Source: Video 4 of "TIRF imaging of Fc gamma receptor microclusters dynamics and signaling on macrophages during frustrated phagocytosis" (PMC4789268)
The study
The authors place mouse bone marrow-derived macrophages on a glass-supported lipid bilayer carrying mobile IgG antibodies. The IgG engages the cells' Fcγ receptors, and the cell tries to engulf a flat surface it cannot take up (frustrated phagocytosis). They film the receptor-bound IgG and downstream signalling proteins at the contact surface.

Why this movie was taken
It images IgG together with Syk, a kinase that acts downstream of Fcγ receptors. Magenta is Alexa Fluor 594-labelled anti-biotin IgG, held on the bilayer by biotinylated lipid; it is used to show IgG-receptor complexes. Green is Syk-mCitrine, introduced into the macrophages by retrovirus. Overlap of the two appears whitish. TIRF microscopy excites only fluorophores within about 200 nm of the glass, so objects that move up out of this layer fade from view. Single merged panel. Imaging began about 3 min after cells were added, one frame every 5 s; the printed clock runs from 00:00:00 to 00:05:35. Scale bar 10 µm.

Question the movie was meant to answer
How are IgG and Syk distributed where the macrophage contacts the bilayer, how does each change in position and brightness over time, and how do the two signals relate to each other?

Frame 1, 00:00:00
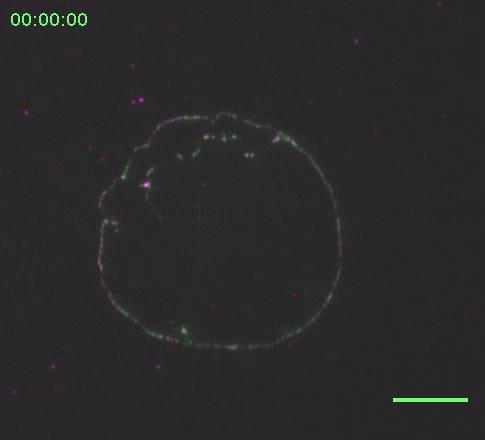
The macrophage is trying to engulf an antibody-coated surface it can never close around. Its Fcγ receptors bind IgG that diffuses in the bilayer, so ligated receptors can gather into microclusters. From other work, Src-family kinases then phosphorylate the receptors' ITAMs, Syk docks there through its paired SH2 domains, and its signalling promotes the actin assembly that pushes the margin outward. The movie asks where IgG–receptor complexes and Syk meet, and whether Syk stays as the complexes move and age.

About 3 min after plating, the cell is already widely spread, with a footprint roughly 32 µm across. Receptor engagement and Syk recruitment are concentrated at its margin, where a thin, beaded, nearly continuous rim carries both signals, in proportions that vary from bead to bead. Fine lobes on one side suggest locally uneven protrusion. A few micrometres inside that side lies a broken arc of clusters, most holding both IgG and Syk, one notably IgG-rich. These may be older clusters left behind or moving inward; a single frame cannot tell. The central contact is almost empty of both, though complexes lifted beyond the TIRF layer would be missed. IgG specks outside the cell lack Syk, as expected where no macrophage receptors are engaged.

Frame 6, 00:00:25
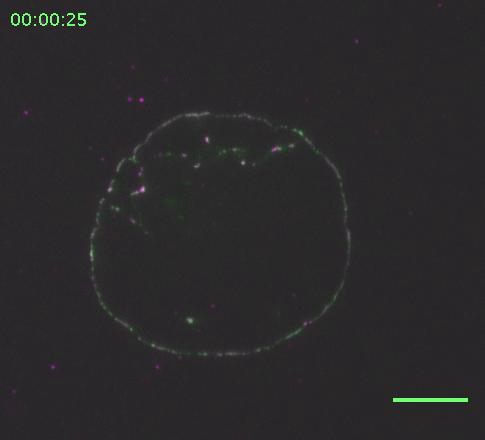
The macrophage is still spreading: its footprint widens from about 32 to 34.5 µm in 25 s, though not evenly. The two flanks each gain roughly 1 µm and the opposite edge slightly less, while the lobed margin mostly smooths. IgG and Syk remain together along the advancing rim, so receptor engagement and kinase recruitment are probably renewed as the edge meets fresh antibody.

The inner clusters can now be placed: some come from the margin, and several move inward. At one end of the arc, an IgG-rich cluster that touched the rim now lies about 1.5 µm farther in. A Syk-bright cluster near the opposite edge travels about as far inward (roughly 4 µm/min) as the rim moves away. Retrograde actin flow or myosin pulling could drive this; neither is labelled.

The large IgG-rich clump at the arc's other end, about 3 µm inside one flank, hardly shifts but gains Syk within 15 s before tilting back toward IgG. Most clusters keep Syk as they move. One left by the lobed side looks IgG-richer, but the balance flickers, so Syk loss is not established.

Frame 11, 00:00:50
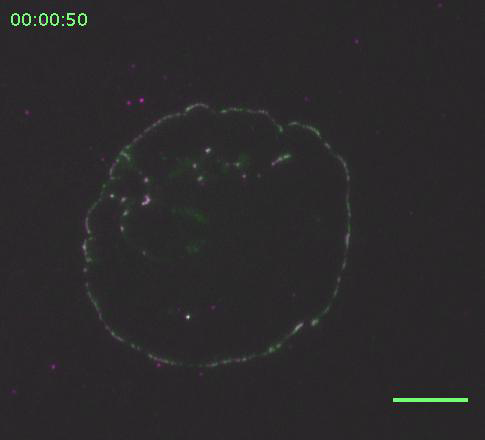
The macrophage keeps spreading, but now mainly along its shorter axis: the lobed edge and the opposite edge each advance about 1–1.5 µm, one flank gains slightly less, and the other stalls. The footprint is now roughly 35 µm both ways. The margin lobes again as neighbouring stretches advance past a lagging notch, so protrusion is probably controlled locally. IgG and Syk still mark most of the rim.

Behind it, the broken arc resolves into discrete clusters that drift 1.5–2 µm inward (about 4 µm/min), while the one near the opposite edge slows and compacts. Syk retention varies. The cluster I flagged as IgG-richer now has a more balanced signal, arguing against steady Syk loss there. Another in the arc turns IgG-rich and dims over several frames, so Syk may be leaving it.

Hazy Syk patches without matching IgG appear near the centre. These are probably cytoplasmic Syk where the ventral membrane nears the glass, rather than new receptor complexes.

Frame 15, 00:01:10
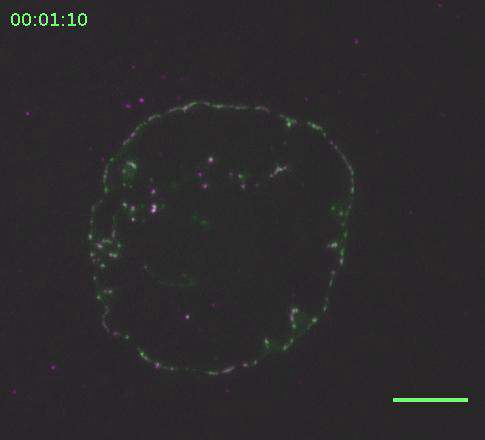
The macrophage's spreading is becoming uneven: the lobed edge (whose notch largely fills) and the opposite edge still advance, by up to about 1 µm, while parts of both flanks pull back about as far. The margin is probably shifting locally from actin-driven protrusion toward retraction, so net gain slows.

Where the margin stalls or retreats, receptor complexes collect just behind it. Over 20 s, new groups of clusters carrying both IgG and Syk appear along both flanks, some in hazy Syk. The continuous rim is probably breaking up there, with complexes drawn inward.

The older arc clusters move another 1–1.5 µm inward, still about 4 µm/min. Two of them go from balanced to IgG-rich, and the now stationary cluster near the opposite edge dims and shifts toward IgG, so some complexes probably lose Syk before their IgG disperses. Others stay balanced.

A faint Syk arc with little matching IgG sweeps about 3 µm toward the opposite edge (10 µm/min), against the cluster flow. A moving line of close membrane contact or a cortical wave would explain this better than transported complexes.

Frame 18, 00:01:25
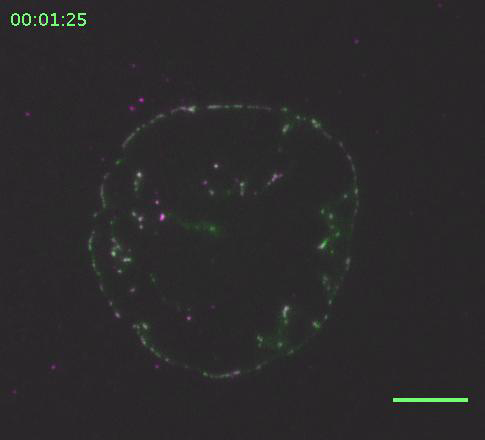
The macrophage has resumed protruding along much of the flank opposite the IgG-rich clump, so the earlier retreat there was probably brief. The rim moves about 0.5 µm outward while Syk-bearing clusters behind it move 1–1.5 µm inward, separating the advancing margin from complexes probably carried rearward. The lobed edge dips slightly; on the clump's flank, the corner toward the opposite edge pulls in by up to about 2 µm, leaving clusters at the fold.

The large IgG-rich clump moves about 1.5 µm inward (6 µm/min). Its Syk drops by roughly a quarter, mostly in the last 5 s, while its IgG stays bright, so its IgG excess grows. An elongated arc cluster and the stationary one near the opposite edge also shift toward IgG, but another becomes more balanced, so not every shift is one-way loss.

A central Syk streak without IgG strengthens and lengthens as far as the clump. The outward-moving Syk arc travels another 2 µm or so by 01:20 (about 12 µm/min), then fades. From other work, actin rings under spreading macrophages expand at about 2.4 µm/min (PMC12111861); this arc is faster, so a shifting membrane contact line is more likely than such a wave.

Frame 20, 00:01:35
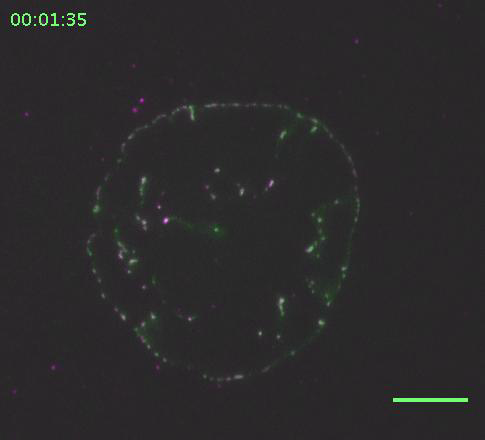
The macrophage keeps pushing its lobed and opposite edges outward by roughly 0.4 µm, while receptor complexes gather inward at uneven speeds. Where two lobes meet, a short spur carrying IgG and Syk grows inward from the rim to about 1.5 µm. The complexes there are probably drawn into a fold or pulled rearward as neighbouring membrane advances.

On the flank opposite the IgG-rich clump, the brightest cluster moves about 1.7 µm inward in 10 s (10 µm/min), versus 3–6 µm/min in the arc. Local actin contraction could add to retrograde flow there. Toward the opposite edge, Syk haze around another group disappears, leaving two compact clusters that keep both signals as they drift inward.

The large clump stays IgG-rich, whereas the dim cluster near the opposite edge becomes more balanced again, so Syk loss there was not lasting. Syk may rebind that complex, or nearby cytoplasmic Syk may add signal. The central streak dims along its length, leaving a compact distal spot.

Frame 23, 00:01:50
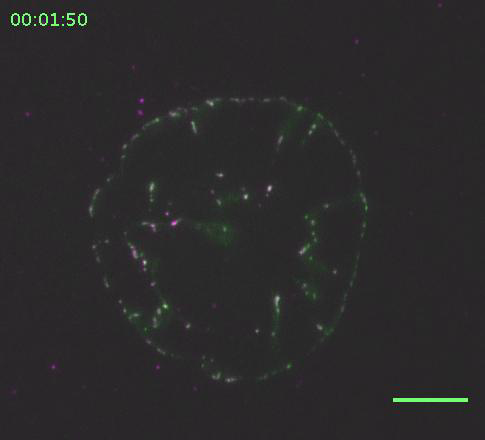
The macrophage is still protruding and drawing receptor complexes inward, but its margin keeps dividing into advancing and retreating sectors. The lobed edge and the flank opposite the IgG-rich clump gain about 0.7–1 µm. The opposite edge stalls, and on the clump's flank one sector advances while its neighbour pulls in, so protrusion and contraction probably compete locally.

The spur now shows how inner clusters can form: it separates from the rim, moves about 2 µm inward (roughly 8 µm/min) with IgG and Syk together, and the rim advances behind it. At the corner between the clump's flank and the opposite edge, clusters are drawn inward at similar speed into a chain.

Syk haze disappears around another group on the clump's flank, leaving compact, more IgG-rich clusters. The large clump brightens briefly in Syk, then turns IgG-rich again, supporting fluctuating association. The central Syk streak spreads into a diffuse fan without matching IgG, which better fits cytoplasmic Syk under closely apposed membrane than receptor-bound Syk.

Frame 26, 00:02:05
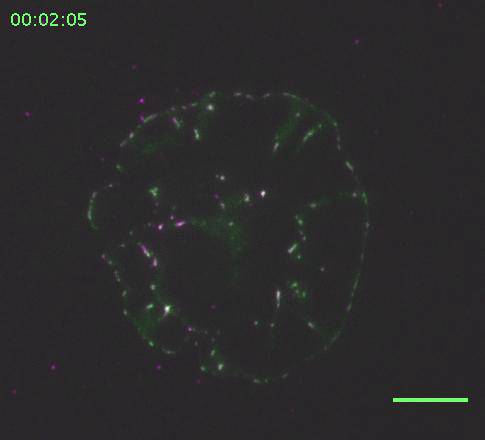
The macrophage's margin is now dividing into lobes separated by inward clefts, so retraction is probably outpacing protrusion in some sectors. The middle of the lobed edge still advances about 0.7 µm, but the flank opposite the IgG-rich clump pulls in about 1.5 µm near the lobed edge. From the rim beside that notch, a faint radial Syk band runs inward to the flank's clusters. On the clump's flank an existing gap deepens, and where that flank meets the opposite edge a continuous rim breaks into a cleft about 3 µm deep, lined with faint clusters.

Two more receptor clusters leave the lobed edge, one as a spur, the other partly because the rim advances past it. This supports rim shedding as a source of inner complexes. At the corner beside the clump, a chain of clusters merges into one bright focus with both IgG and Syk, so crowding can accompany strong Syk association.

The large clump moves about 0.7 µm inward (3 µm/min) and stays IgG-rich, while a similarly old arc cluster keeps a balanced signal, so age alone does not set Syk content. The central Syk fan spreads and thins, still without matching IgG.

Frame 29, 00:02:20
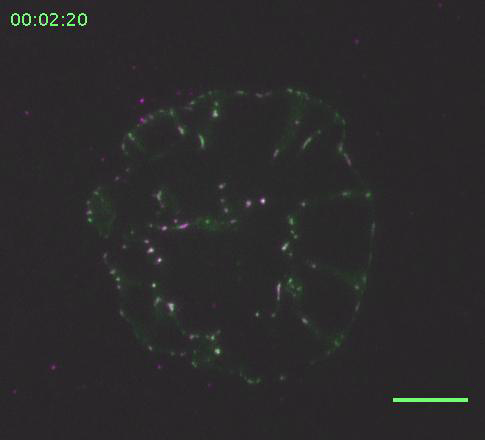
The macrophage resumes protruding in several sectors, which tempers my suggestion that retraction was taking over. The flank opposite the IgG-rich clump advances about 0.5–0.9 µm. At the corner cleft, the lobes on either side approach each other and the gap narrows from about 4 to under 2 µm, leaving receptor clusters at its inner end. Behind the advancing flank, a cluster moves about 1.2 µm inward (5 µm/min) as a second faint radial Syk band forms between it and the rim. This may be a membrane fold or cytoplasmic Syk held close to the glass.

On the clump's flank, an elongated IgG–Syk cluster splits in two beside a spot that was already separate, so clusters can divide as well as merge. Two arc clusters move about 1 µm inward and turn IgG-richer, though only in the latest frame. Nearer the lobed edge, a recently shed cluster becomes Syk-richer and stays so, fitting stronger Syk association in younger complexes.

The central Syk fan collapses to a narrow, speckled streak, consistent with changing membrane apposition.

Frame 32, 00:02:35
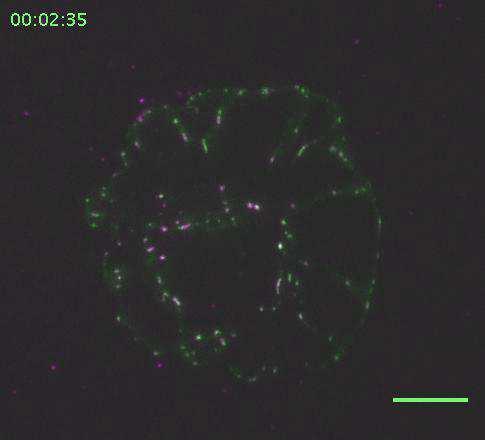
The macrophage is still protruding outward while drawing older receptor complexes toward the centre, and the two movements are most clearly opposed on the flank opposite the IgG-rich clump. There the rim advances about 0.8 µm while several clusters move 1–1.4 µm inward (4–6 µm/min), fitting retrograde actin flow behind a protruding edge. The opposite edge instead pulls in by up to 1 µm in places and its rim becomes sparse.

Inside the lobed edge, two IgG-rich arc clusters converge from about 2 to 1 µm apart and almost touch, so inward transport can crowd complexes together. The large clump barely moves, so whatever carries its neighbours no longer shifts it appreciably. Its IgG excess shrinks, with Syk concentrated at its outer end.

On the clump's flank, two neighbouring spots turn markedly IgG-rich, then regain a little Syk, again favouring fluctuating association. An elongated Syk-bright cluster nearby gives way to small spots, one IgG-rich, as the surrounding haze fades. The far flank's newer radial Syk band also weakens, supporting transient membrane apposition or a fold.

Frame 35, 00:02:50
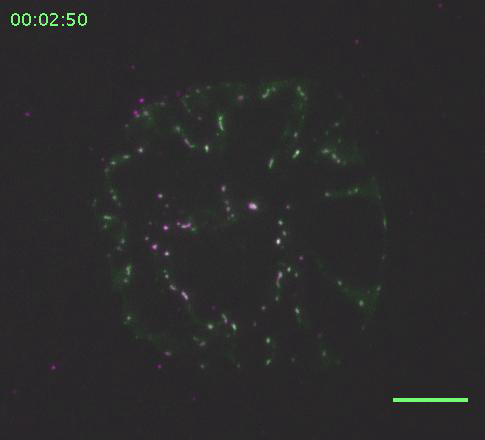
The macrophage is now contracting at its opposite edge and part of the clump's flank while still pushing out elsewhere. The opposite edge keeps its curved rim until 02:40. That rim then breaks up, and its outermost clusters end up roughly 1.5–2 µm farther in. Neighbouring complexes move about 2 µm inward (8 µm/min), faster than most arc clusters, so local contraction probably adds to retrograde flow. The lobed edge and the far flank still advance about 0.8–1 µm. The lobed edge does so as a hazy Syk front, with the beaded complexes left behind.

The two converging IgG-rich arc clusters fuse into one bright, still IgG-rich focus, so complexes can coalesce, at least within the resolution here. The large clump hardly moves and keeps a moderate IgG excess, while the central Syk streak fades.

Two younger inner clusters near the lobed edge instead become clearly Syk-richer within 15 s while moving little, so Syk can still accumulate after a complex leaves the rim. The far flank's radial Syk haze strengthens again, which better fits a fluctuating fold or membrane apposition than lasting recruitment.

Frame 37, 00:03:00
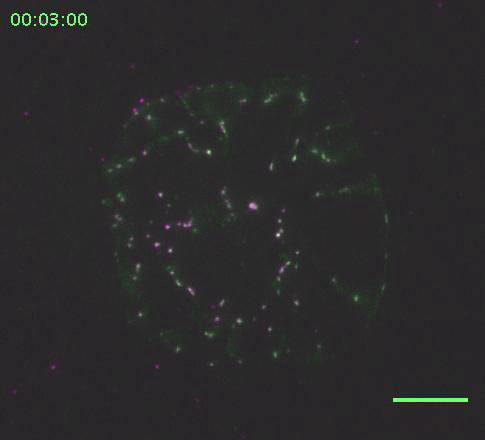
The macrophage is still carrying receptor complexes inward from most of its margin, fastest on the clump's flank and at the opposite edge. On the clump's flank, hazy Syk groups shrink to compact IgG–Syk clusters that move 1.2–1.6 µm inward (7–10 µm/min), while faint Syk haze stays outside them. Transport of complexes therefore does not require equal retreat of the whole membrane. Near the opposite edge, one cluster moves about 2 µm inward and a neighbour turns IgG-rich.

The far flank's rim gains only about 0.3 µm, yet the inner tip of its radial Syk band moves 1.3 µm inward with its clusters. This favours a fold or aligned complexes drawn rearward over static membrane apposition. At the corner between the clump's flank and the lobed edge, clusters align and Syk links them into a line about 10 µm long, perhaps along a lobe boundary.

The recently fused focus stays put and turns IgG-richer. The large clump resolves into IgG-rich beads, so crowded complexes can loosen again.

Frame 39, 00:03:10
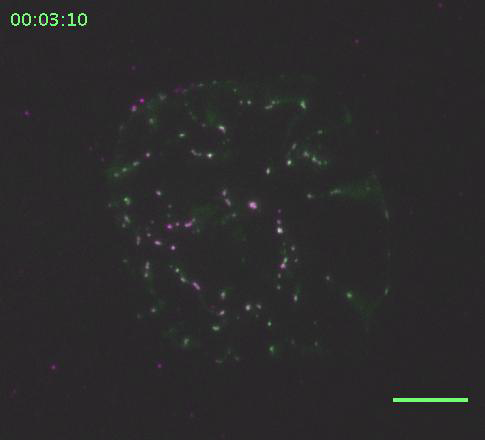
The macrophage is still pulling receptor complexes inward, now fastest near the opposite edge, where one IgG–Syk cluster moves about 2 µm (12 µm/min) toward a nearly stationary neighbour. Complexes moved by different local forces can therefore meet, which probably promotes coalescence. Along the clump's flank, clusters move 1–1.8 µm.

On the far flank, the radial band's inner clusters move about 1.1 µm inward, while its Syk haze stays near the rim and widens into a fan. Receptor-bound and diffuse Syk probably coexist there, so band movement alone does not imply a moving fold. The long corner line also breaks as its Syk bridge disappears, leaving separate clusters.

In the arc nearest the far flank, two beads merge but keep balanced signals, so fusion does not require Syk loss; the earlier fused focus remains IgG-rich and still. Near the clump, one cluster becomes more IgG-rich while another regains balance, again supporting variable Syk association.

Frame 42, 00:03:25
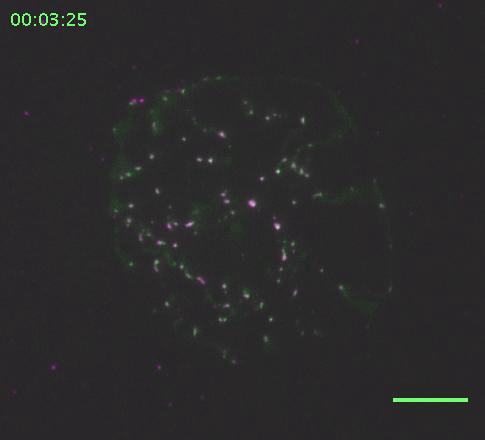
The macrophage is pulling receptor complexes inward from almost every side while a thin Syk-marked margin stays in place or advances along the lobed edge, the far flank and the clump's flank, so peripheral complexes there are probably riding actin flow independent of edge retreat. At the opposite edge and its corners the rim signal itself draws in or disappears, so the contact begins to taper there. Behind the lobed and opposite edges, clusters move 1.4–2.1 µm (6–8 µm/min). The far flank's radial-band clusters move 1.3–2.2 µm (5–9 µm/min), leaving their Syk haze near a rim that gains at most about 0.4 µm. The fused focus and large clump barely move, so transport probably slows near the central zone, where complexes pile up.

At the corner between lobed edge and far flank, a continuous Syk outline emerges and turns into the cleft, where clusters line up and travel toward the fused focus. The clump's flank regains a faint Syk rim outside its retreating clusters, fitting renewed protrusion.

In the far-flank arc, beads crowd closer. Two IgG-rich clusters near the clump regain Syk while a nearby central pair turns IgG-richer, again supporting locally variable exchange.

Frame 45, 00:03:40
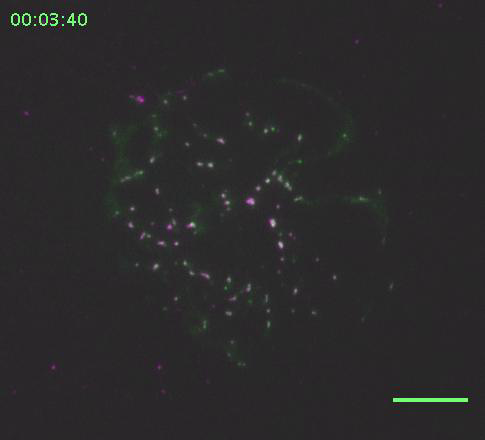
The macrophage keeps carrying receptor complexes inward, and transport now clearly slows toward the centre, which strengthens my earlier reading of pile-up there. In the cleft between the lobed edge and far flank, the outer clusters move about 2–2.5 µm in 15 s (8–10 µm/min) and the innermost 1.4 µm, while the fused focus hardly shifts. The innermost gap shrinks from about 3.6 to 2 µm. Behind the lobed edge, outer clusters likewise move 1.5–2.3 µm but deeper ones under 1 µm, as expected if actin flow dissipates or complexes uncouple from it near the centre.

In the far-flank arc, an elongated cluster rounds up and closes on its neighbour, keeping both signals. A small bead converging there turns IgG-rich.

The far flank's margin is no longer simply holding: its middle retreats about 1 µm as the upper radial Syk band narrows behind its inward-moving cluster. The lower band fades together with the Syk rim between this flank and the opposite edge, leaving isolated clusters and a contact that tapers toward the opposite edge. The membrane there has either retracted or lifted beyond the TIRF layer. Part of the lobed edge still advances about 1 µm.

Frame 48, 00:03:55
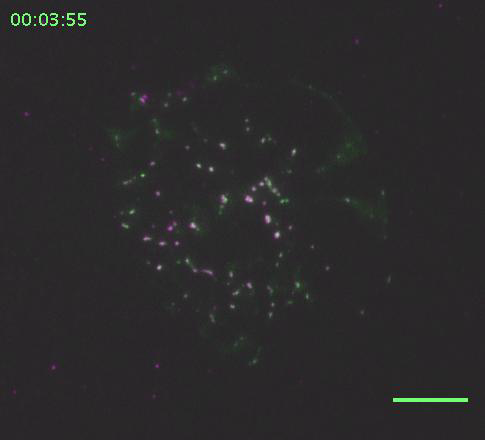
The macrophage keeps crowding receptor complexes toward its central zone, but the chain in the cleft is slowing as it compacts. From its outer end to its inner bead, movement falls from about 1.8 to 0.5 µm in 15 s, and the gap to the fused focus narrows from 2 to 1.5 µm. Peripheral clusters beyond the cleft still travel 1.6–2.3 µm (6–9 µm/min), among them the bead in the far flank's radial band, which fits inward flow weakening, or complexes uncoupling from it, near the centre.

At the cleft's mouth, Syk haze without matching IgG spreads in both bordering lobes while the Syk line farther in fades, so this is probably cytoplasmic Syk in membrane pressed to the glass.

Across the cell, the clump's flank keeps its marginal Syk haze until 03:50, then largely loses it. The line of clusters at its corner with the lobed edge hardly moves: its inner bead stays strongly Syk-rich while two neighbours turn IgG-rich. Just beyond that corner, an IgG speck that had sat still and Syk-free since the start gains clear Syk as margin clusters and another aggregate reach it. Contact with the cell therefore brings Syk to IgG that was already clustered.

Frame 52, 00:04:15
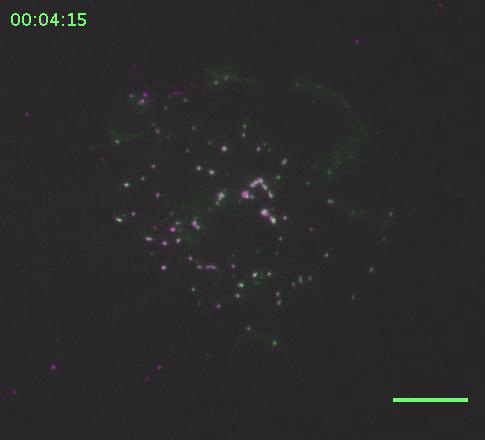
The macrophage is still packing receptor complexes into its central zone, and the margin feeding it is now retracting at the tapered end of the footprint. Outlying clusters there sweep about 2.5–4 µm inward in 20 s (up to 11 µm/min) as the Syk haze between them fades. Around the lobed edge the Syk-marked rim holds, so this is probably local contraction added to inward actin flow.

The cleft chain shortens from about 5.5 to 3.5 µm: its outer end moves 2 µm and its inner bead only 0.6 µm. The gap to the fused focus stays near 1.5 µm because the focus itself now creeps inward, so it is slow rather than anchored. Two large neighbouring clusters close from 2.4 to about 1.5 µm.

Syk association still diverges. One cluster above the retracting end turns steadily IgG-rich as it moves, while others nearby hold or regain Syk. The line of clusters between the clump's flank and the lobed edge breaks into compact spots. Its inner bead loses its Syk excess abruptly at 04:00 while its IgG holds, just after the surrounding haze has gone. Some of that excess may therefore have been Syk in closely apposed membrane rather than receptor-bound. Central Syk haze without IgG reappears, again probably cytoplasmic.

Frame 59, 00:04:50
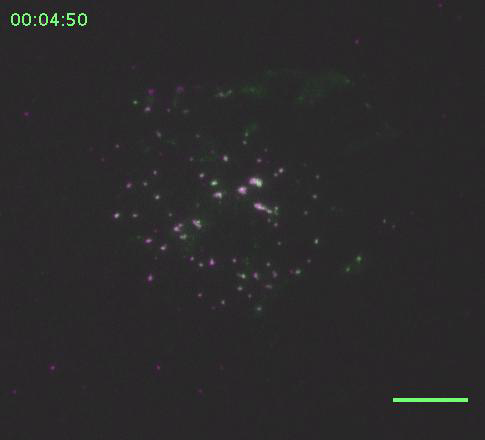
The macrophage is contracting around its receptor complexes, drawing in the tapered end while losing the Syk-marked rim along much of the side containing the cleft. The tapered end's outermost cluster moves inward almost continuously by about 5 µm in 35 s (9 µm/min), whereas central clusters shift only 0.5–1.5 µm. Elsewhere, Syk haze spreads along the margin into a broad patch without matching IgG, probably marking cytoplasmic Syk in closely apposed membrane. Rim loss alone could reflect lifting beyond the TIRF layer rather than retraction.

Near the centre, an arched bead string compacts from about 3 to 1.7 µm, and two neighbouring clusters join into one elongated body. Both composites remain IgG-rich inward and relatively Syk-rich outward, so coalescence does not immediately equalise Syk association; newer arrivals may form the outer parts. A nearby cluster approaches another group, closing the gap from 3.6 to 1.7 µm, and becomes Syk-richer, while an IgG-rich string elsewhere leaves a compact IgG-rich spot. Central crowding therefore still does not predict Syk loss.

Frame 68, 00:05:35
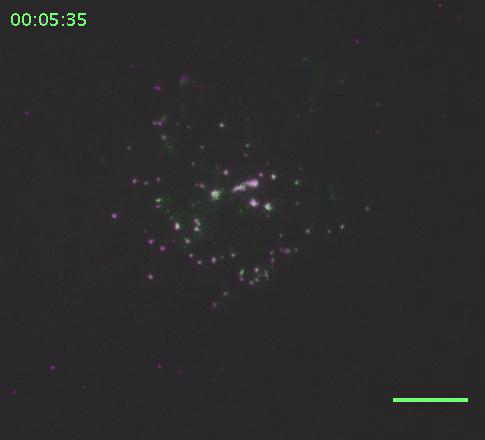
The macrophage is still drawing in its periphery while reorganising the receptor complexes near its centre, where some contacts between complexes last and others come apart. Two central clusters about 1.7 µm apart meet by 05:10 and round up into one Syk-rich focus. The compact IgG-rich/Syk-rich composite loses the contrast between its halves, turns mostly IgG-rich, then meets its neighbour to form a ribbon about 3 µm long. The elongated body I described as joined instead separates along its IgG/Syk boundary into spots about 2 µm apart, so it was probably contact rather than true fusion. Its Syk-rich half gathers small neighbouring beads, supporting retained Syk in newer arrivals.

Peripheral clusters on two sides travel 4–5 µm in 45 s (about 6 µm/min) as their Syk excess evens out. At the tapered end, the followed cluster slows to about 5 µm/min on joining others, while an IgG-rich spot stays behind, probably uncoupled from flow. The marginal Syk patch largely fades, through retraction or membrane lifting.

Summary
The macrophage spreads over mobile IgG, and its Fcγ receptors gather the IgG into microclusters that recruit Syk. From other work, Src-family kinases phosphorylate the receptors' ITAMs, Syk docks there through its SH2 domains, and its signalling supports actin-driven protrusion (PMC12872395). At 00:00:00 both signals form a nearly continuous rim around a footprint about 32 µm across. The footprint widens to about 39 µm by 02:35, while complexes leave the rim and travel inward, typically at 3–6 µm/min and in bursts of 8–12 µm/min, probably on retrograde actin flow. From 01:10 the margin divides into advancing and retreating sectors; from about 02:50 retraction becomes more prominent, first at the edge opposite the lobes. By 03:40 the beaded rim has mostly given way to scattered clusters inside faint Syk haze. Near the centre complexes slow to 1–2 µm/min and crowd; some merge, others touch and separate. By 05:35 they form a loose central group with a few large foci. Because the contact surface is flat, engulfment cannot close, so the cell probably moves from spreading to contraction; lifting from the glass could also explain the lost margin.

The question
Partly answered. IgG and Syk coincide in the rim (00:00:00) and in most clusters carried inward (01:35, 02:35), so Syk is recruited where receptors engage antibody and often stays during transport. IgG specks outside the cell lack Syk; one gains it when margin clusters reach it (03:40–03:55). Clustered Syk and diffuse Syk both rise until about 02:30–03:00. Clustered Syk then falls by about a third and diffuse Syk by more than half by 05:35, while clustered IgG falls only about a tenth. Most clusters followed for long keep a similar IgG-to-Syk balance, and neighbours differ persistently: the fused focus is IgG-rich at 03:40, and IgG-rich and Syk-rich foci lie side by side at 05:35. A minority swing toward IgG or back within seconds, so no single age-dependent rule emerges. Syk also appears without matching IgG as haze and streaks (01:35, 03:40). Merged signals, unequal bleaching and vertical movement prevent measuring true Syk turnover.

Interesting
1. Syk content differs between neighbouring clusters, even after they touch, and in some it changes within seconds. Local kinase–phosphatase balance could set Syk docking. I am fairly sure of the lasting differences, moderately sure of the larger swings (small ones are within measurement scatter), and less sure of the cause. Photobleaching recovery of Syk, an ITAM-phosphorylation reporter and swapped fluorophores would test it.

2. Complexes move inward while parts of the margin hold or advance (02:35, 03:25), and slow near the centre (03:40). Either actin flow dissipates there or complexes uncouple from it; in B cells, Arp2/3-dependent retrograde flow carries receptor microclusters inward and helps them coalesce (PMC8318000). The slowing is fairly certain. Filming labelled actin and myosin with the clusters, with and without actin or myosin inhibitors, would separate these explanations.

3. Syk streaks and bands with little or no IgG come and go within tens of seconds; one arc sweeps outward at about 11 µm/min from 00:50 to 01:20. They are probably cytoplasmic Syk where membrane nears the glass. Actin waves occur under macrophages in frustrated phagocytosis (PMC12111861), but the rings described there expand more slowly, about 2.4 µm/min; Syk docked elsewhere is also possible. I am moderately confident. A membrane dye, a soluble fluorescent protein and SH2-mutant Syk would distinguish these: only docked Syk should need working SH2 domains.

